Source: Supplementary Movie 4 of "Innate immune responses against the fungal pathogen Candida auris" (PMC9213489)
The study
The authors compare how two yeast-like human fungal pathogens, Candida auris (strain BJCA001) and Candida albicans (strain SC5314), interact with host cells and with the innate immune system, in cell culture and in mice.

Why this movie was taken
It is one of a set in which each fungus is filmed with a different human epithelial or endothelial cell line. Here live C. albicans is co-incubated with HaCaT cells, a human skin keratinocyte line; a matching movie shows C. auris with the same line. Fungi for such experiments were grown exponentially in YPD medium at 30 °C beforehand; the host cells were kept at 37 °C. Single greyscale panel that looks like transmitted light, with no fluorescent marker described. The recording covers 5 h in 300 frames, about 1 min per frame (played at 20 frames per second, 1 s of video = 20 min). No clock or scale bar is visible in the two frames checked; the exact magnification and fungus-to-cell ratio are not stated for this movie.

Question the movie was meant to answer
How do C. albicans cells and skin keratinocytes behave and interact during co-incubation, and are fungal cells taken up by the host cells?

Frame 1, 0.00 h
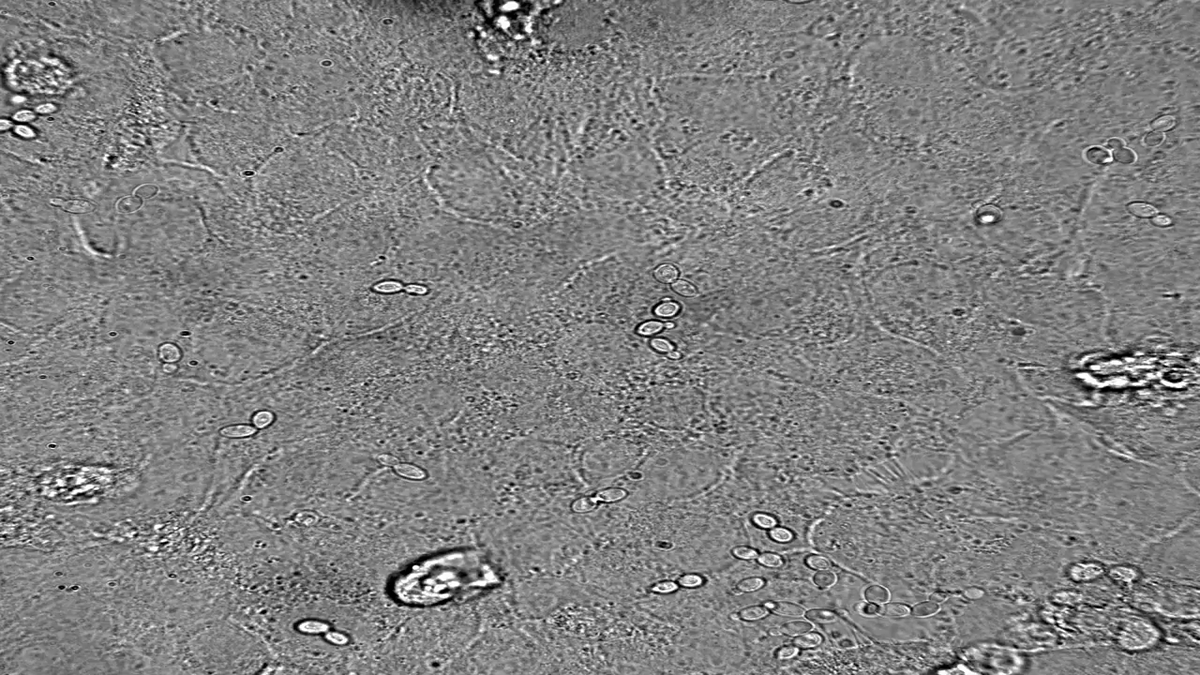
The system pairs a sheet of human keratinocytes with a fungus that can change shape to invade it. HaCaT cells have spread flat and nearly confluent, with granular cytoplasm, faint borders and, at one junction, a comb of fine parallel strands, probably adhesive bridges or retraction fibres between neighbours. A few rounded, highly refractile, granular cells sit on or in the sheet and are probably dying or detaching, so some damage likely predates any fungal attack.

Candida albicans is still in its yeast form: smooth ovals, mostly mother-bud pairs and short clusters, as expected from exponential growth at 30 °C. I see no clear hyphae. Some yeasts are crisp and others faint, which probably reflects different heights and does not by itself show uptake.

In other work, warmth near 37 °C, together with serum or near-neutral pH, drives yeast into hyphae through cAMP-PKA and Efg1 signalling. Hyphae display adhesins such as Als3, which engages E-cadherin and EGFR-family receptors to induce endocytosis; they can also push in by tip growth and secrete the toxin candidalysin. Keratinocytes are not professional phagocytes, so the test is whether fungi are engulfed, force entry, or simply grow over the sheet.

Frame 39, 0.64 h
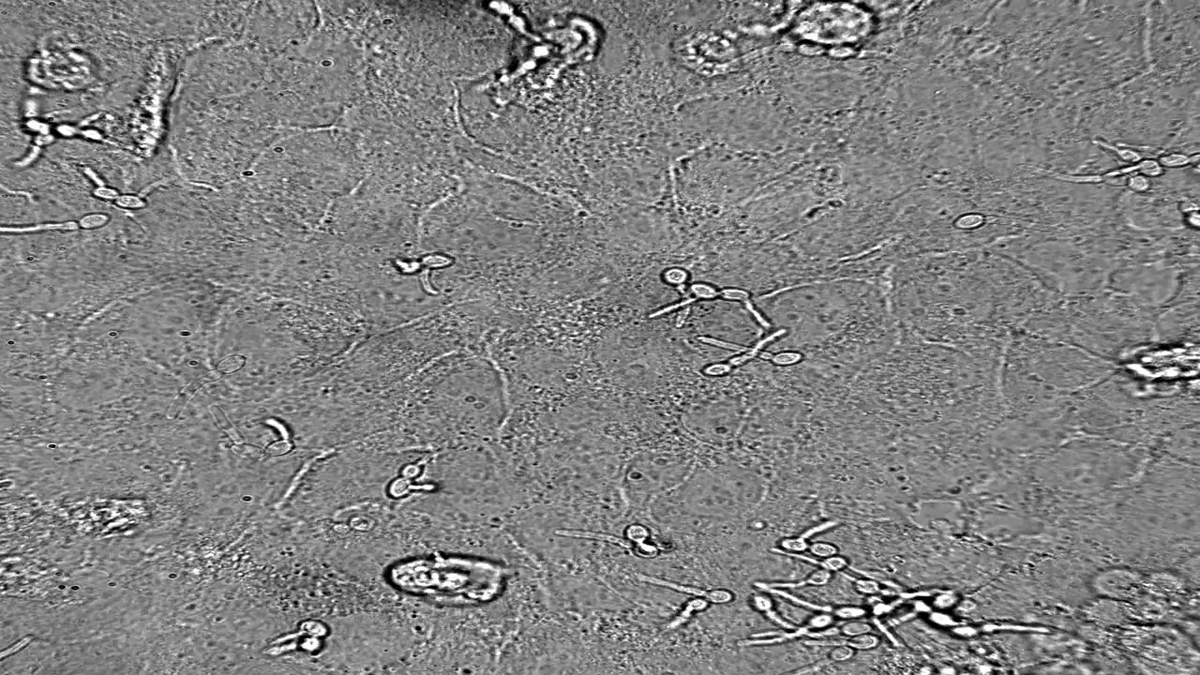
Candida albicans has switched from budding to hyphal growth, and almost all the yeasts have responded. At the start they were smooth ovals; the first short projections appear by about 0.2 h, and by 0.64 h many cells carry narrow, near-parallel-sided germ tubes one to three cell lengths long. Mother and bud often each send out a tube, so both can polarise. One isolated oval still shows no clear tube, so timing varies. Such early onset suggests that induction began before filming, probably when the fungi met warm medium.

In other work, Cdc42, actin cables and the Spitzenkörper focus secretion at the tip, which would explain growth in length without widening. Tubes extend in many directions and cross in the dense cluster, without obvious common homing.

The keratinocytes remain spread, with shifting borders and no widespread collapse. Faint or strongly refractile tubes probably lie at other heights; neither engulfment nor penetration is demonstrated yet.

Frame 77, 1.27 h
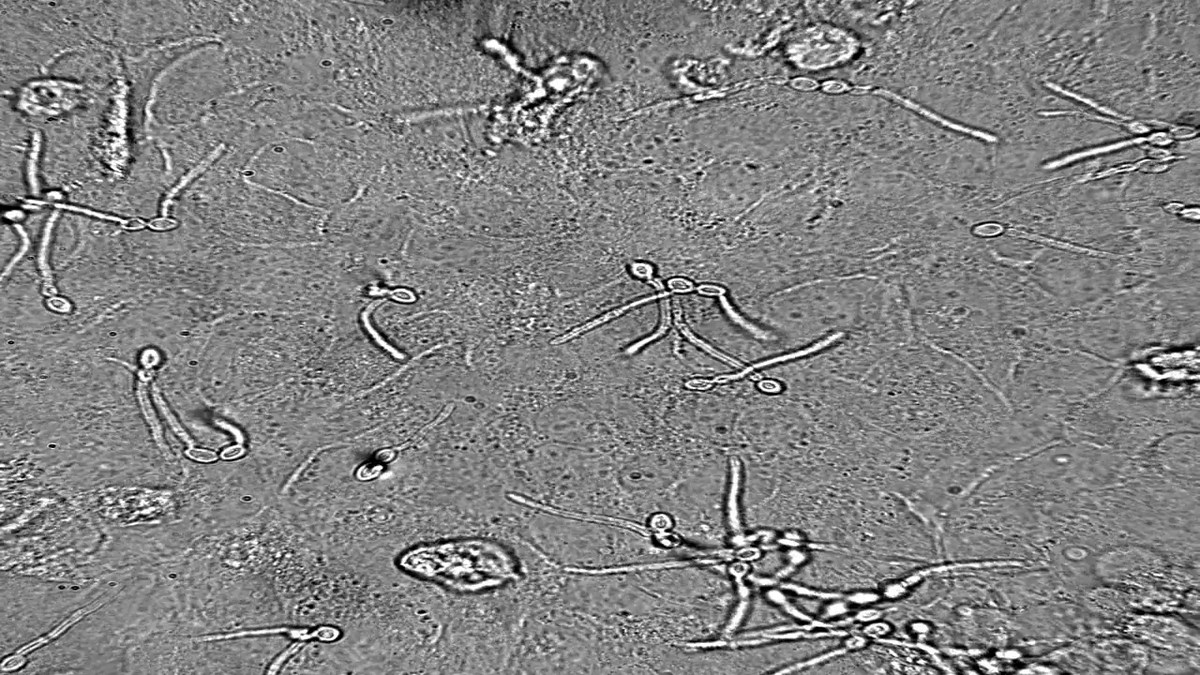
The fungus is now putting its growth into tip extension. Tubes that were one to three cell lengths have mostly doubled or more by 1.27 h, at a fairly steady pace and with little widening, while the mother ovals keep their shape. This fits continued delivery of wall material to the apex. The pair beside a rounded keratinocyte now sends tubes in opposite directions, one far across the sheet. The isolated yeast that lagged has a faint tube about four cell lengths long, so it was late, or its early tube was out of focus, rather than unresponsive.

Hyphae cross keratinocyte borders without visibly stopping or turning, arguing against strong contact guidance. Several groups shift or swing as they lengthen, so they are probably not yet firmly anchored. The refractile keratinocyte rounds up, then lengthens again, through active contraction or tumbling. The flat sheet keeps remodelling its borders without collapse. Faint hyphal segments could lie beneath cells, but I see no engulfing cup or clear entry site.

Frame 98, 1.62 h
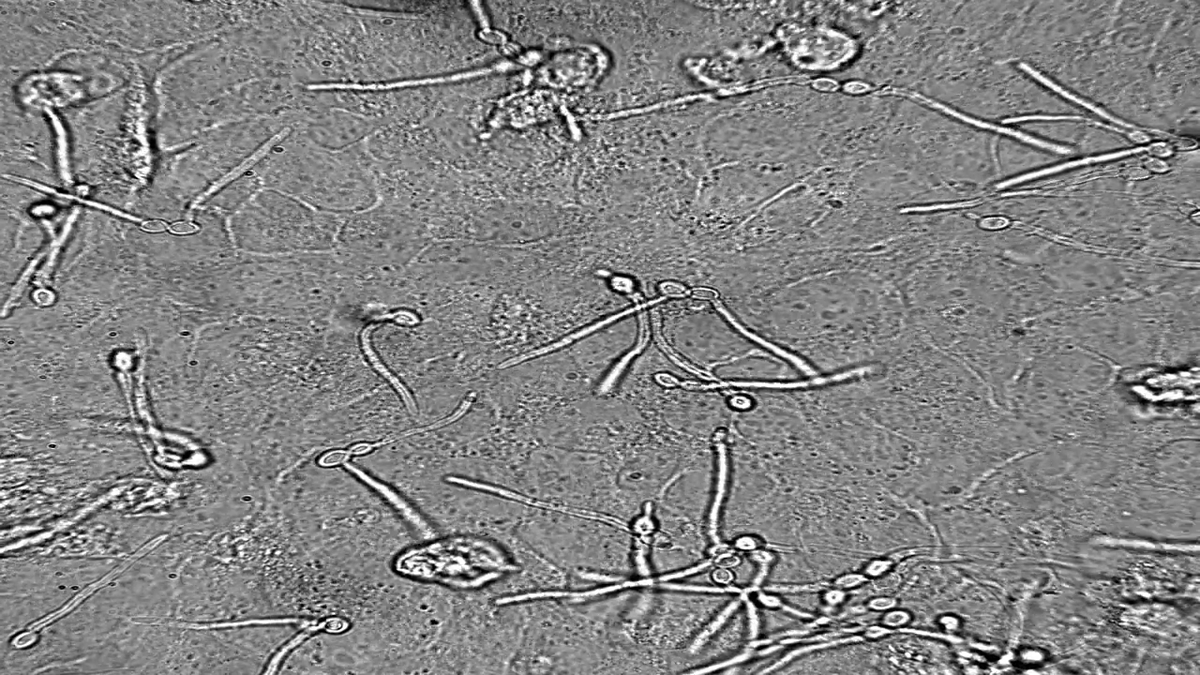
Candida albicans keeps extending at its hyphal tips, and the growing filaments are increasingly meeting compromised host cells. The long tube from the pair beside the upper rounded keratinocyte gains roughly one to two yeast lengths in about 20 min, still without widening.

One mother-bud pair seems to acquire a long hypha that ends at the refractile, elongated keratinocyte. It was probably growing out of the focal plane and then tipped down: a dark blur beside the yeast stretches from about 1.39 h and resolves into a sharp tube by 1.62 h, too fast for tip growth alone. Another tip now meets a rounded keratinocyte near the left edge. Overlap cannot distinguish adhesion or penetration from chance crossing, and nothing shows that hyphae sought these cells.

Several colonies still pivot, so attachment remains partial. Polygonal keratinocyte borders become clearer and shift while the sheet stays spread, suggesting local junction or edge remodelling, not general lysis. I see no uptake.

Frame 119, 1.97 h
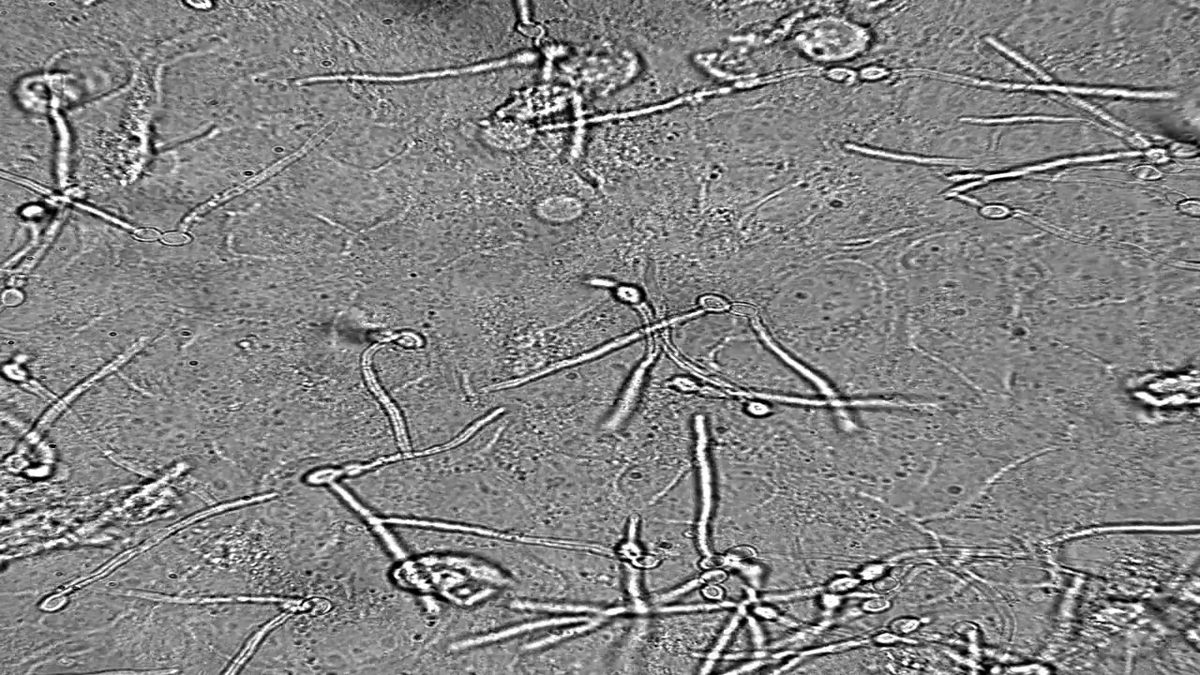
Candida albicans is still driving growth into its hyphal tips, and its longer filaments now cross one another and the compromised keratinocytes. The hypha from a lone yeast near the lower left gains about two yeast lengths in 0.35 h, without obvious widening. Colonies remain loosely held: one at the left edge swings gradually, then shifts abruptly between about 1.86 and 1.91 h, probably as growing tubes lever it off a weak contact.

The hypha ending at the elongated, refractile keratinocyte now shows a short tip beyond that cell's far edge. It has therefore grown across the cell, but over, under and through look alike here. The cell keeps its outline and refractility, so I see no immediate lysis.

Near the upper rounded cells, a smooth pale disc appears by about 1.86 h and persists, with a second pale bulge against the cell cluster. These are probably membrane blebs from dying keratinocytes; fungal injury is possible, but prior damage could explain them. The flat sheet persists, with no demonstrable uptake.

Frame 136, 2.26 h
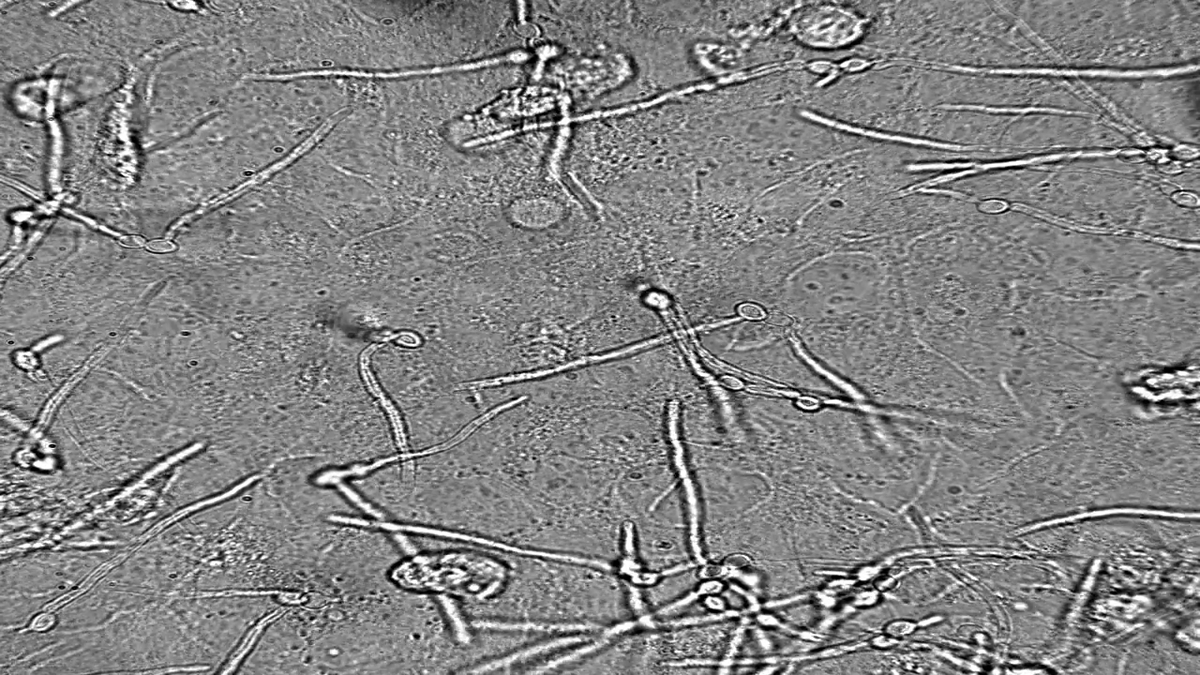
Candida albicans is still extending at its tips, and host-cell contact does not visibly stop it. The hypha crossing the elongated, refractile keratinocyte now projects clearly beyond it, having gained roughly one to two yeast lengths. That cell stays refractile and intact in outline, so I see no burst; over, under and through remain indistinguishable.

On the upper granular keratinocyte, the pale bulge enlarges into a smooth, rounded dome with few granules at the cell's free end, and the tip of a crossing hypha comes to lie over it. A large membrane bleb fits best: cytosol pushes the membrane out where it has come loose from the actin cortex, as injured or dying cells often do. The hypha may press on the cell, but the bulge began before the tip reached it, so the tip need not be the cause. The separate pale disc nearby persists.

The pair beside the upper rounded cells now bears short new outgrowths, probably fresh buds or tubes, so some growth restarts at the mother cells. The central colonies shift and tilt, showing weak attachment. The flat sheet keeps its borders and nucleoli, with no demonstrated uptake.

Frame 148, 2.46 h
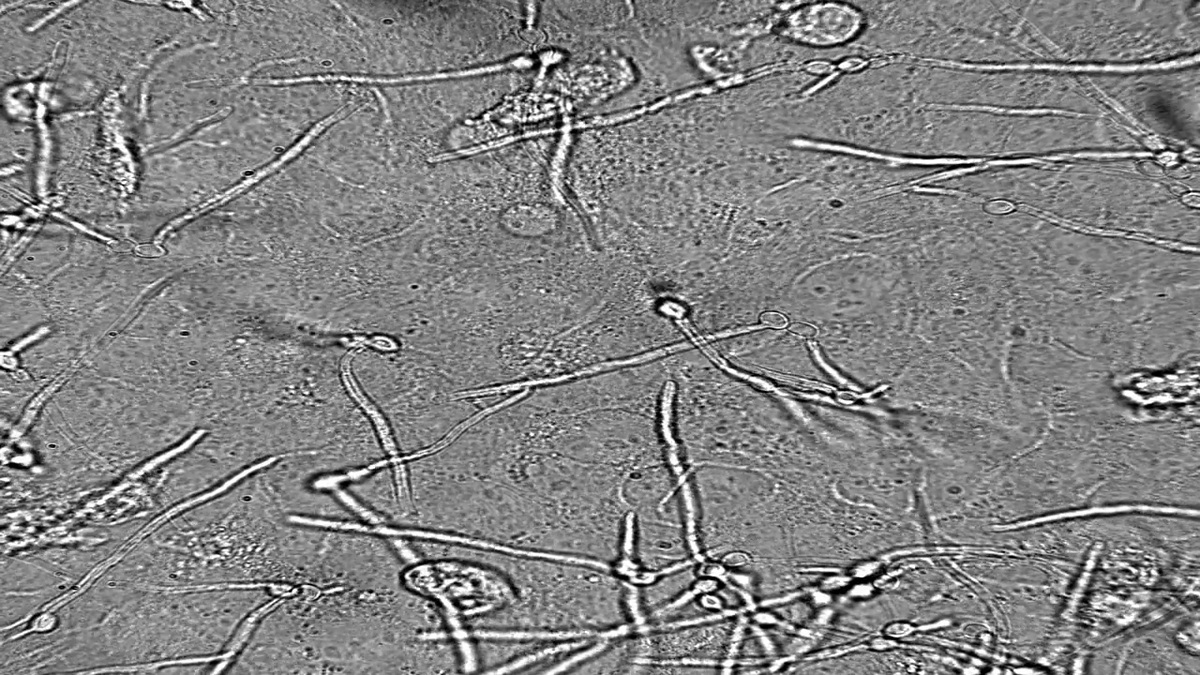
Candida albicans is extending its established hyphae and starting new ones from the mother cells. Several long tips gain a little over one yeast length in 0.2 h. The short outgrowth from the pair beside the upper rounded cells has lengthened into a narrow tube, so it is secondary hyphal growth, not a bud. A central yeast and one near the lower left also show short projections, though tilting into focus could contribute. Polarised growth can therefore probably restart at a second site while the first tip stays active.

The smooth dome on the upper granular keratinocyte begins to shrink, while the hypha lying over it grows on past the cell's far end. A bleb that draws back usually means that cortical actin has re-formed beneath the membrane, so this cell may still be able to contract; the dome's retreat as the tip advances argues against wrapping of the hypha. Near the right edge, a hypha swings gradually until it overlaps its neighbour, so attachment is still incomplete. Crossed keratinocytes keep their outlines, and the flat sheet persists with nucleoli visible; I see neither lysis nor demonstrable uptake.

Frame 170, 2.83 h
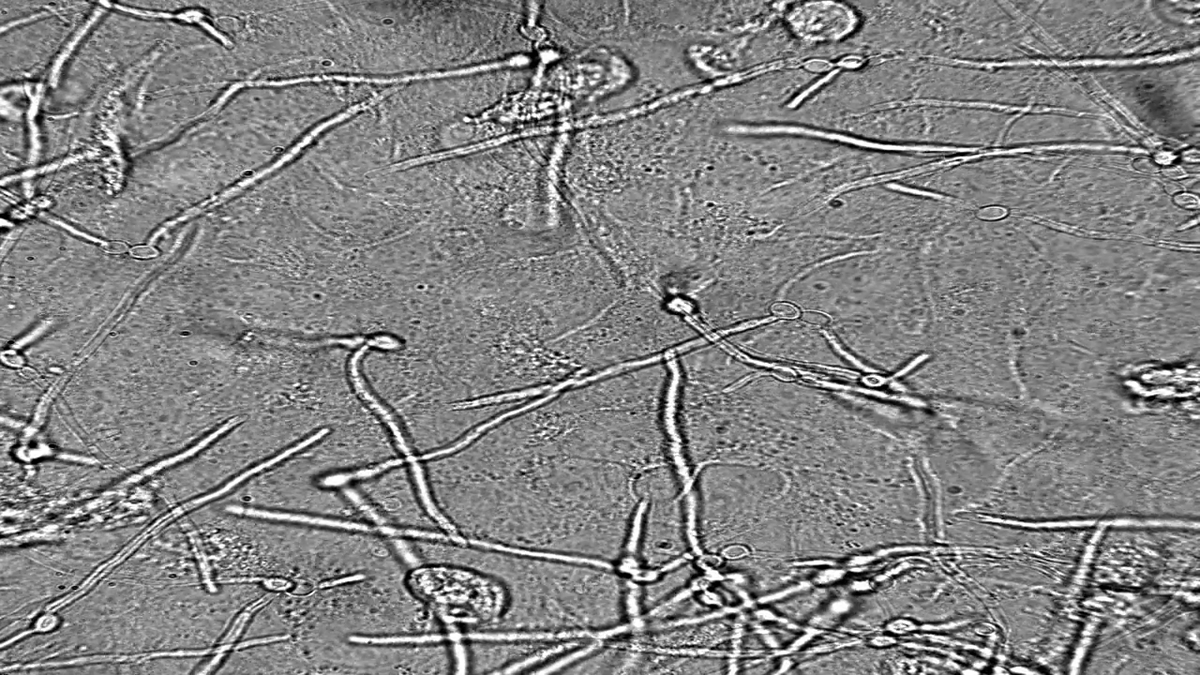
Candida albicans keeps its hyphal tips extending steadily, and its filaments are merging into a loose mesh over the keratinocytes. Several long hyphae gain up to roughly two yeast lengths in 0.37 h without obvious widening, so the pace has not clearly slowed. Shorter tubes lengthen too, including the secondary one from the pair beside the upper rounded cells. The lone oval yeast at right is aligned with a lengthening tube at its opposite pole, probably its second.

At right, that yeast's first tube becomes fainter between about 2.53 and 2.58 h but can still be followed along its length, while the yeast changes much less; elsewhere, blurred filaments sharpen. These changes probably reflect slight tilting in depth, not engulfment or lysis.

The bleb on the upper granular keratinocyte shrinks to a small remnant, leaving the hypha projecting farther, while the granular cell body barely moves. Bleb retraction therefore continues without collapse of the cell. A second hypha, out of focus, grows over the edge of the pale disc nearby and hides part of it. The flat sheet shows no general collapse and no demonstrable uptake.

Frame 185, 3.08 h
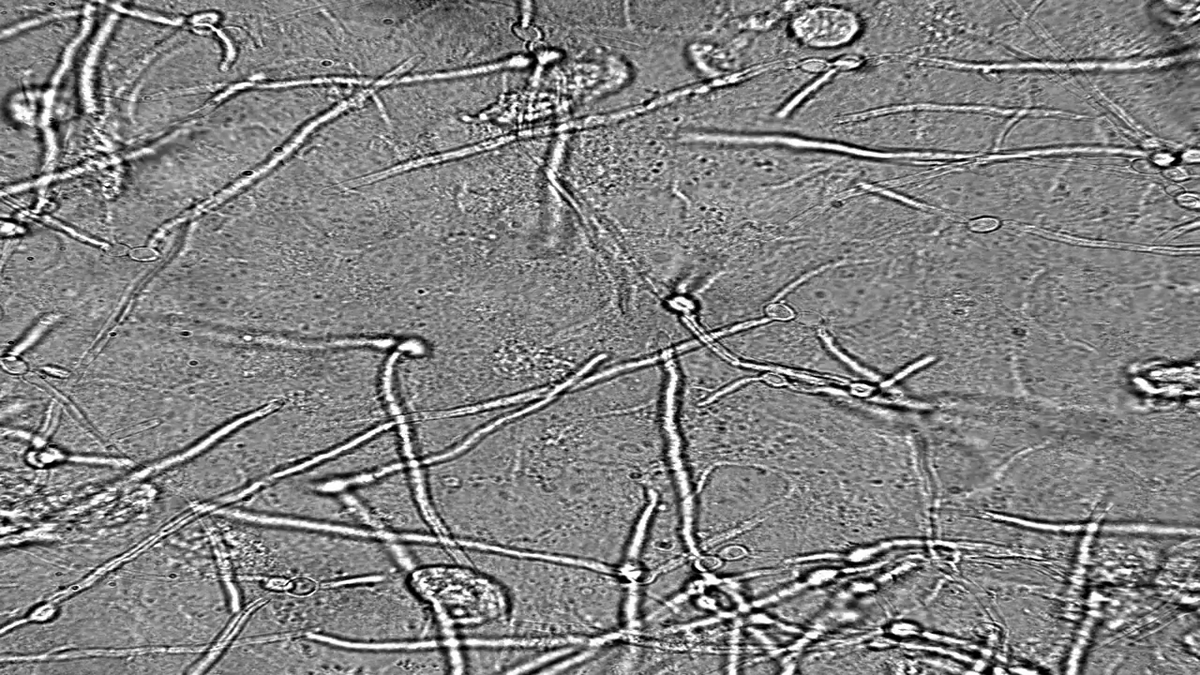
Candida albicans keeps extending at its tips while growth and loose attachment rearrange the mesh. Several long hyphae gain roughly one and a half yeast lengths in 0.25 h, a pace close to before. The hypha from the pair below the upper left keratinocytes now projects past a filament it meets, with no visible stop or turn. A short upright hypha in the lower central colony behaves differently: its tip begins to bend where it meets a thin, curved keratinocyte border, so some tips may be steered by host edges.

Weak anchorage shows as sudden movement. Between about 2.99 and 3.07 h the left-central colony shifts, its blurred filament sharpening along part of its length, and the lower central colony jumps within a minute or two; the outer sheet changes much less, so this is not a shift of the whole field. The lone right-hand yeast's first tube is clearer again and its second nearly joins the opposite pole, supporting tilting rather than engulfment.

At left, a rounded keratinocyte shifts alongside moving hyphae, which may be pushing or carrying it. The pale disc loses its outline at about 3.04 to 3.07 h, just as the far end of a hypha beside it drops from view, so a local shift in height fits better than rupture. The flat sheet persists, with no demonstrable uptake or general lysis.

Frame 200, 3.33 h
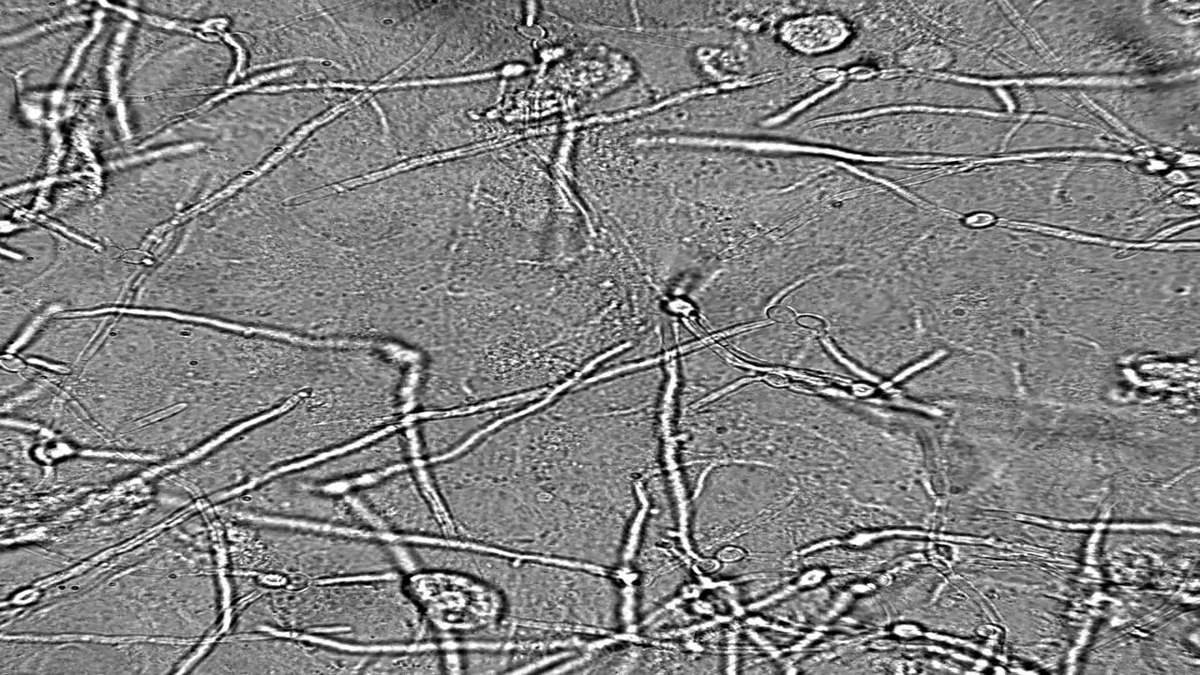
Candida albicans keeps extending at its tips, while the loose mesh still lets whole colonies pivot. The long hypha from the pair beside the upper rounded keratinocyte gains about two yeast lengths in 0.25 h, and others gain about one. The same hypha system also shows a short side projection by about 3.28 h. It may be an early lateral branch, although a crossing filament could look similar. The short hypha that met a curved keratinocyte border in the lower central colony now grows on at a clear angle to its old course, as a tip steered by contact would.

The left-central colony tips again. Its blurred hypha sharpens between 3.08 and 3.16 h and then meets another hypha's end. Its visible end barely advances afterwards, through arrest, overlap or growth out of focus. The colony's other tip no longer overlaps the lower rounded keratinocyte, so that apparent contact was not a lasting penetration or firm adhesion.

A new pale, rounded body swells beside the upper right rounded keratinocyte from about 3.25 h. It lies well away from the earlier disc, so it is probably another bleb, either from that cell or from the flat cell beneath it. The flat keratinocyte sheet shows no general lysis, and I see no engulfment.

